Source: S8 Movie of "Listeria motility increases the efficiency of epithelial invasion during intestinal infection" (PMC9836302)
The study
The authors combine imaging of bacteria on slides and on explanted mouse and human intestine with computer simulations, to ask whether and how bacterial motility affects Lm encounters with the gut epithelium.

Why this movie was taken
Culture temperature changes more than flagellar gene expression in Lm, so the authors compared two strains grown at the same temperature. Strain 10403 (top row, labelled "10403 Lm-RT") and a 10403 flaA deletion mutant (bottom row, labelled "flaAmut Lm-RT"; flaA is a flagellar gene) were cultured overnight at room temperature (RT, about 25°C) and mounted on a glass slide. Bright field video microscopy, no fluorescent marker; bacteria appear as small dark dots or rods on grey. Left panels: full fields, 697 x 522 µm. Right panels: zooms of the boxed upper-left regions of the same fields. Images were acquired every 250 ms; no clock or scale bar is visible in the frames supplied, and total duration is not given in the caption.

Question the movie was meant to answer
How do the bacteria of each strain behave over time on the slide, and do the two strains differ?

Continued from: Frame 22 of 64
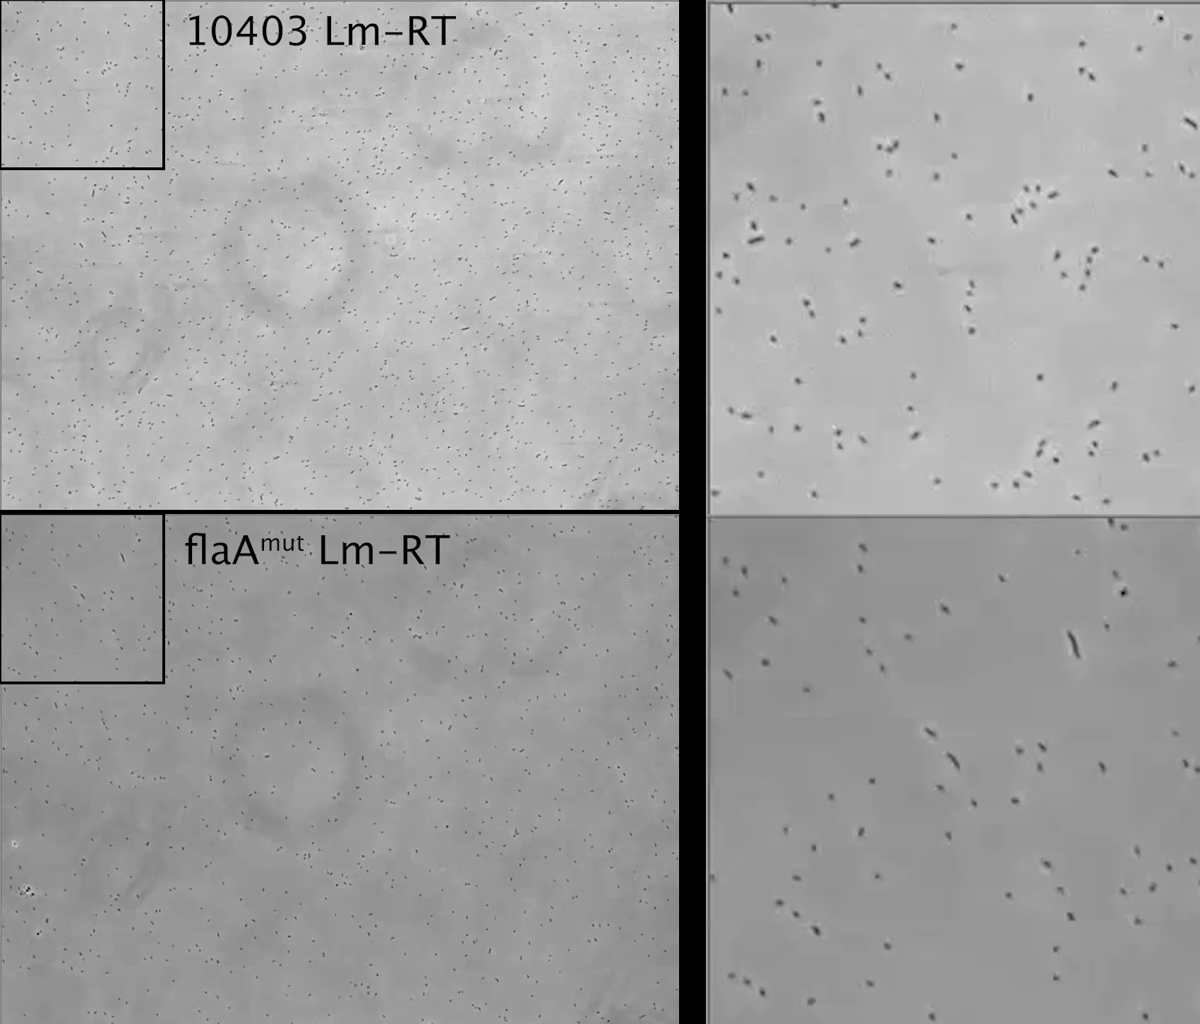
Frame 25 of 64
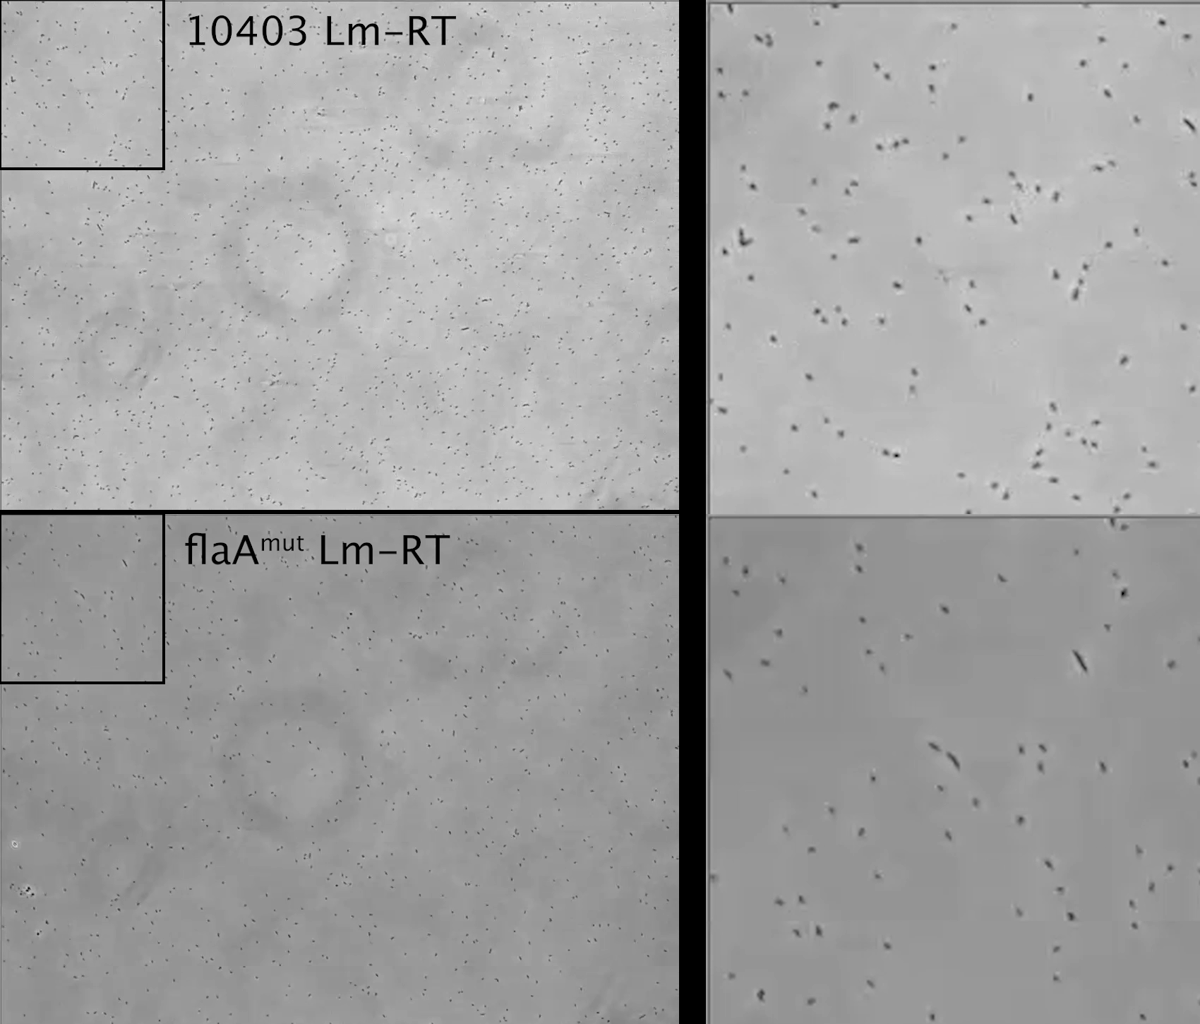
The 10403 cells still propel themselves individually. Two short rods approach from opposite sides at about 3 µm per step, near 12 µm/s if frames are 250 ms apart, and end up touching; a common current could not drive both. The elongated cell that had run near the left edge now meets a shorter rod. It shifts only about 5 µm, and together they form an L. Contact may be blocking its thrust, or its flagella may be reorienting it. Other 10403 rods, including a long one, hold position.

The flaA mutants creep at first, then in the last step about a dozen, including the long rod, leap roughly 3–7 µm together while neighbours stay put. The leap runs opposite to their slow drift so far and involves just the cells that had been drifting. A break in the clip that returns these unattached cells to an earlier point on the same path fits better than a sudden reversed current. Either way the motion is shared and passive, and I take no speed from it.

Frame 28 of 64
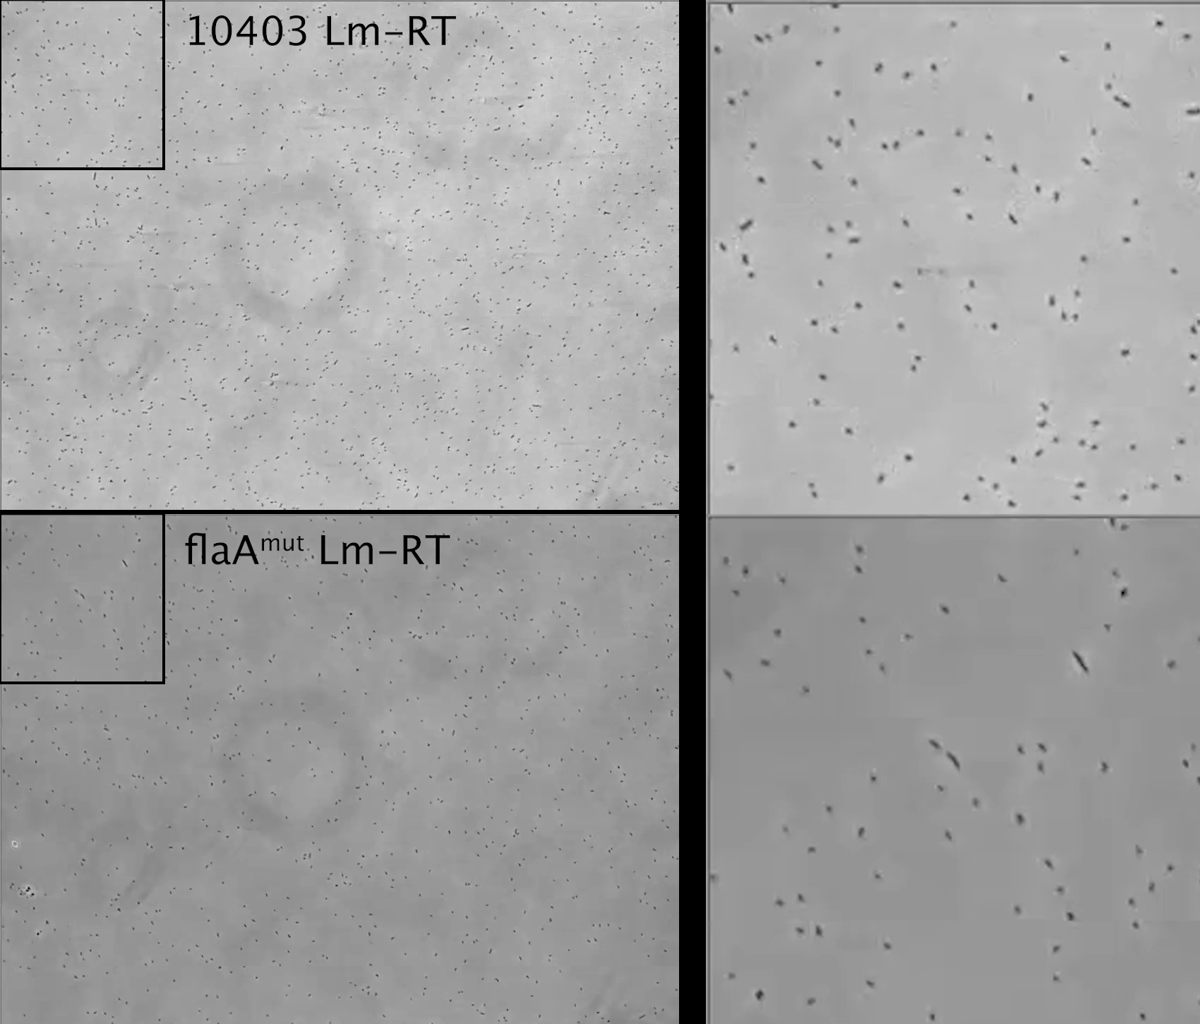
The 10403 swimmers part after contact, each continuing under its own propulsion, so these encounters again leave no lasting adhesion. The two short rods that had just touched overlap, then separate by about 10 µm on different headings. The L also comes apart: its shorter member moves away, while the elongated cell bends, swings to a new tilt and shifts only a few micrometres. Its axis keeps changing after contact ends, so blocked thrust alone does not explain the turn; flagellar reorientation or drag at the glass remains possible.

The long rod I described as holding position now swings toward level and shifts several micrometres, so it was probably paused rather than permanently attached. Several shorter rods still do not move.

Most flaA mutants do not move measurably. The few that do shift about 1 µm, rarely 2–3 µm, mostly in their earlier drift direction, so the reverse leap was not the start of a new current.

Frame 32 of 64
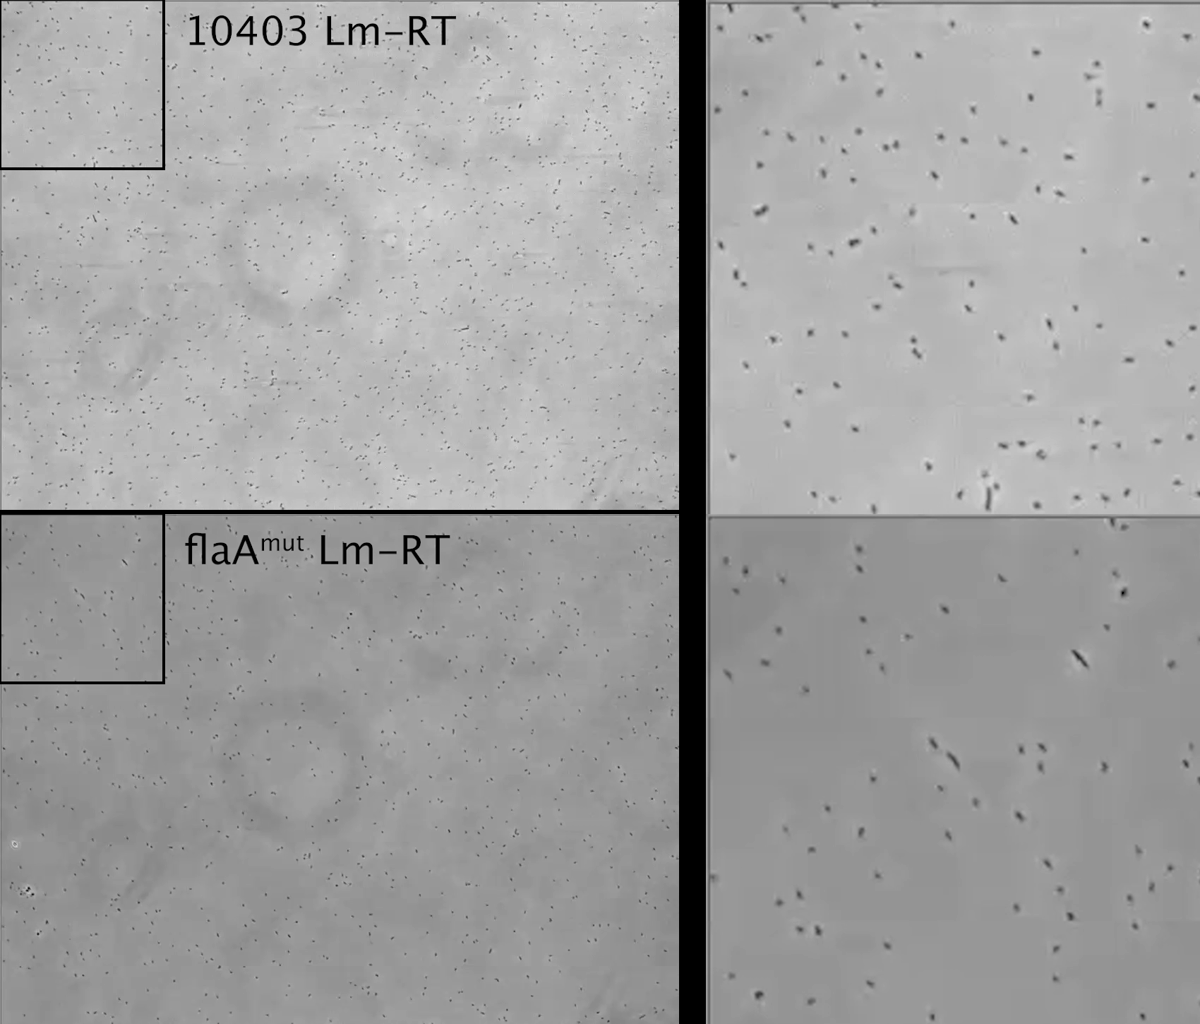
The 10403 cells are still propelling themselves, and their bodies again lead along the direction of travel. A long rod, roughly 9 µm and probably an unseparated pair or chain, enters from the lower edge of the zoom and slides along its own axis. Its tip advances about 4 µm in the last step, near 15 µm/s if frames are 250 ms apart, so long bodies are not necessarily slow.

The elongated cell on the left, probably the one that left the L, has resumed running. It covers about 7 µm in three steps of 2–3 µm, near 10 µm/s, then its axis swings in the last two frames. Thrust therefore returned after contact, and the encounter did not trap it.

Elsewhere two short rods come together end to end while a loose group of four spreads apart. Several neighbours stay in place, including an isolated tilted rod and a close pair.

The flaA mutants keep their arrangement. A few, including the long rod, creep about 1 µm in the same direction as before, so a weak drift of unattached cells persists without any run.

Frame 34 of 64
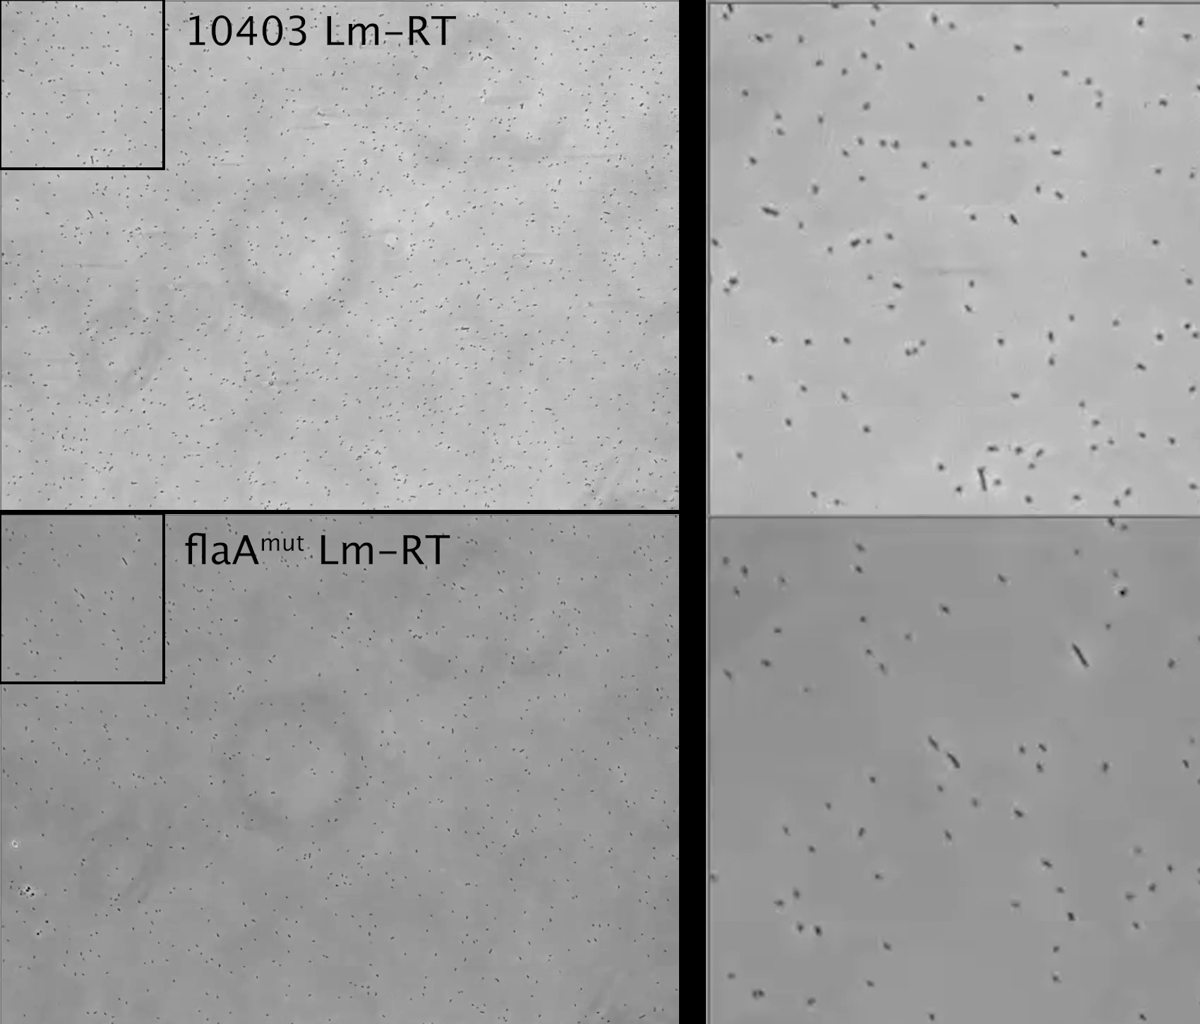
The 10403 cells turn far more abruptly than passive motion should allow. The elongated cell on the left appears to rotate by more than 90° over two frames, passing through nearly upright to nearly level, while its centre shifts only about 3 µm. If frames are 250 ms apart, thermal rotation should be much too slow for a rod this long, so flagellar torque, perhaps with one end dragging on glass, is more likely. Two overlapping cells could still mimic part of the swing.

The long rod near the lower edge keeps moving along its axis, about 4 µm per step (near 15–16 µm/s), with its heading curving slightly, so its thrust persists. A third short rod joins a close pair, then the three spread into a loose row. Several neighbours, including the isolated tilted rod, remain fixed.

The flaA mutants keep their arrangement. A few creep about 1 µm in the common drift direction; the long rod moves with them and turns by about 10°, a passive change far smaller and slower than the 10403 swing.

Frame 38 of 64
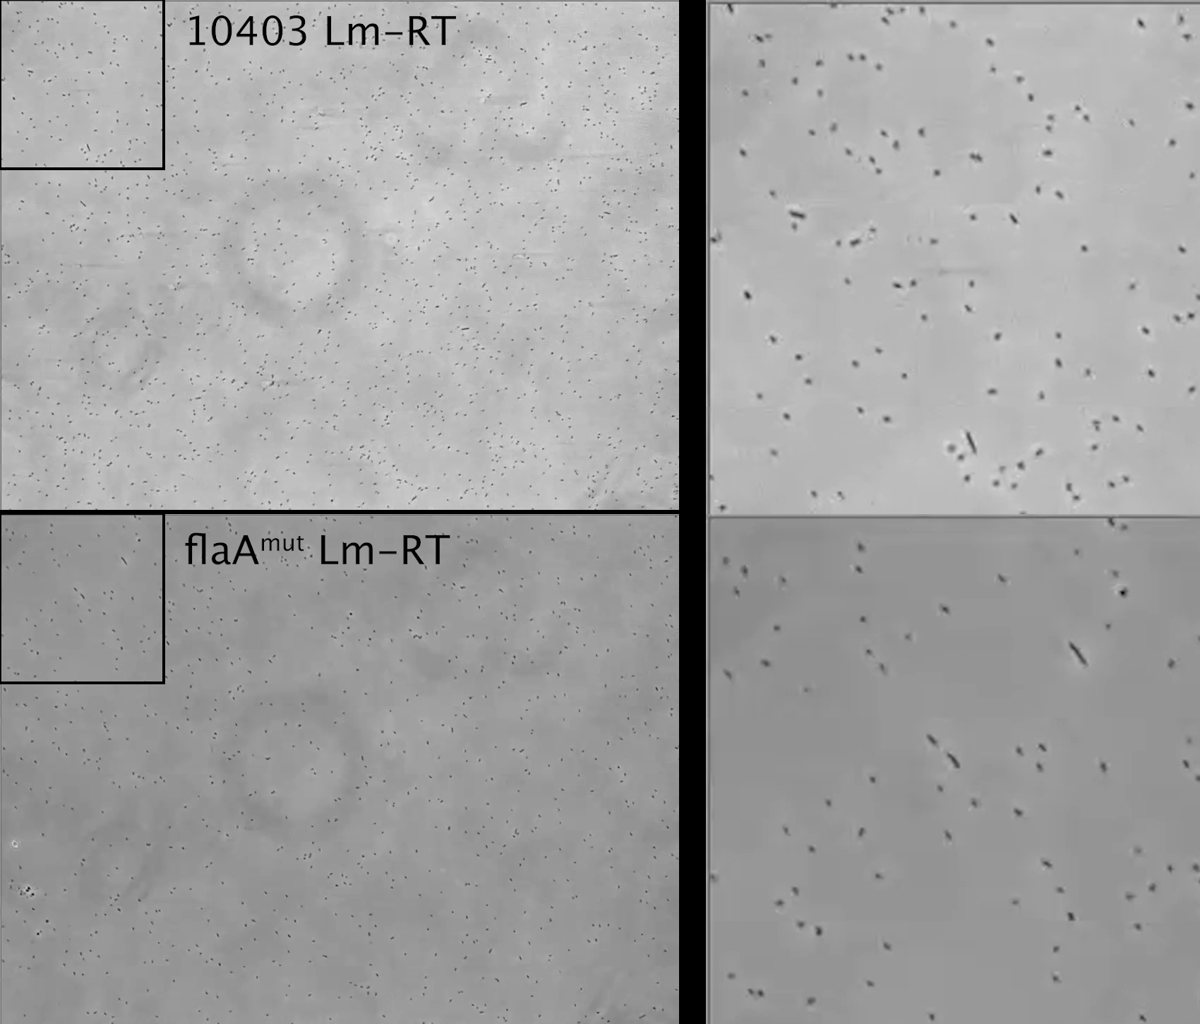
The elongated 10403 cell that had just swung round now runs. It travels about 9 µm along its new, nearly level axis, its steps rising from under 2 to about 3 µm and then slowing. The swing was therefore followed by a run on the new heading, as expected of a true reorientation with the filaments probably rebundling. A shorter rod passes close to it without stopping it. The long rod near the lower edge holds its heading and covers about 13 µm in four similar steps, near 13 µm/s if frames are 250 ms apart. At this scale drag would stop a coasting cell almost instantly, so such even progress requires uninterrupted motor thrust. The isolated tilted rod and several neighbours stay put, probably attached or inactive.

From frame 35 every 10403 cell lies where it did at the start of the movie, and frames 35–38 match frames 1–6. The clip has looped, so these runs are the same ones I described at frame 7, not new cases. The flaA mutants drift by about 1 µm or less and also begin to repeat earlier positions.

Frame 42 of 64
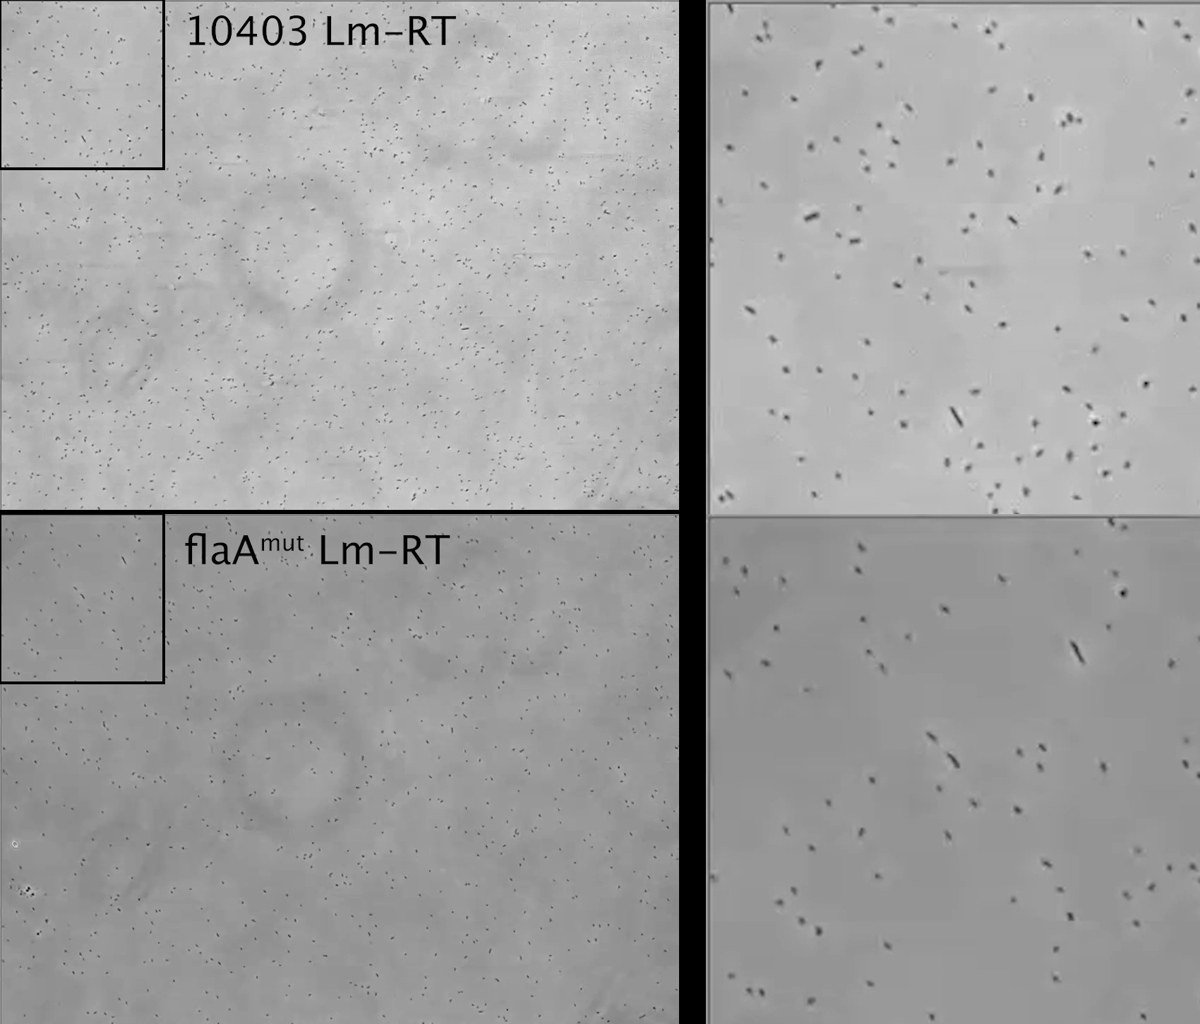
The 10403 cells generate thrust as they did in frames 6–9, which these images replay. The long rod travels about 10 µm along its axis, which tilts gradually as its path curves. All swimmers stop together for one step and then resume, which is a repeated image, not a pause; over the other three steps the long rod averages about 13 µm/s at 250 ms intervals.

The elongated cell on the left slows from about 2 to 1 µm per step as its axis swings roughly 35–40°, so a run is giving way to reorientation, by flagellar torque or drag at the glass. Elsewhere two pairs of short rods converge from opposite sides into a loose cluster, a movement no shared current could produce; whether they adhere is not yet clear. The isolated tilted rod and several neighbours stay fixed.

Most flaA mutants do not move. The rest shift 1–2 µm at most, mainly in the common drift direction, and the long rod creeps with them by under 1 µm.

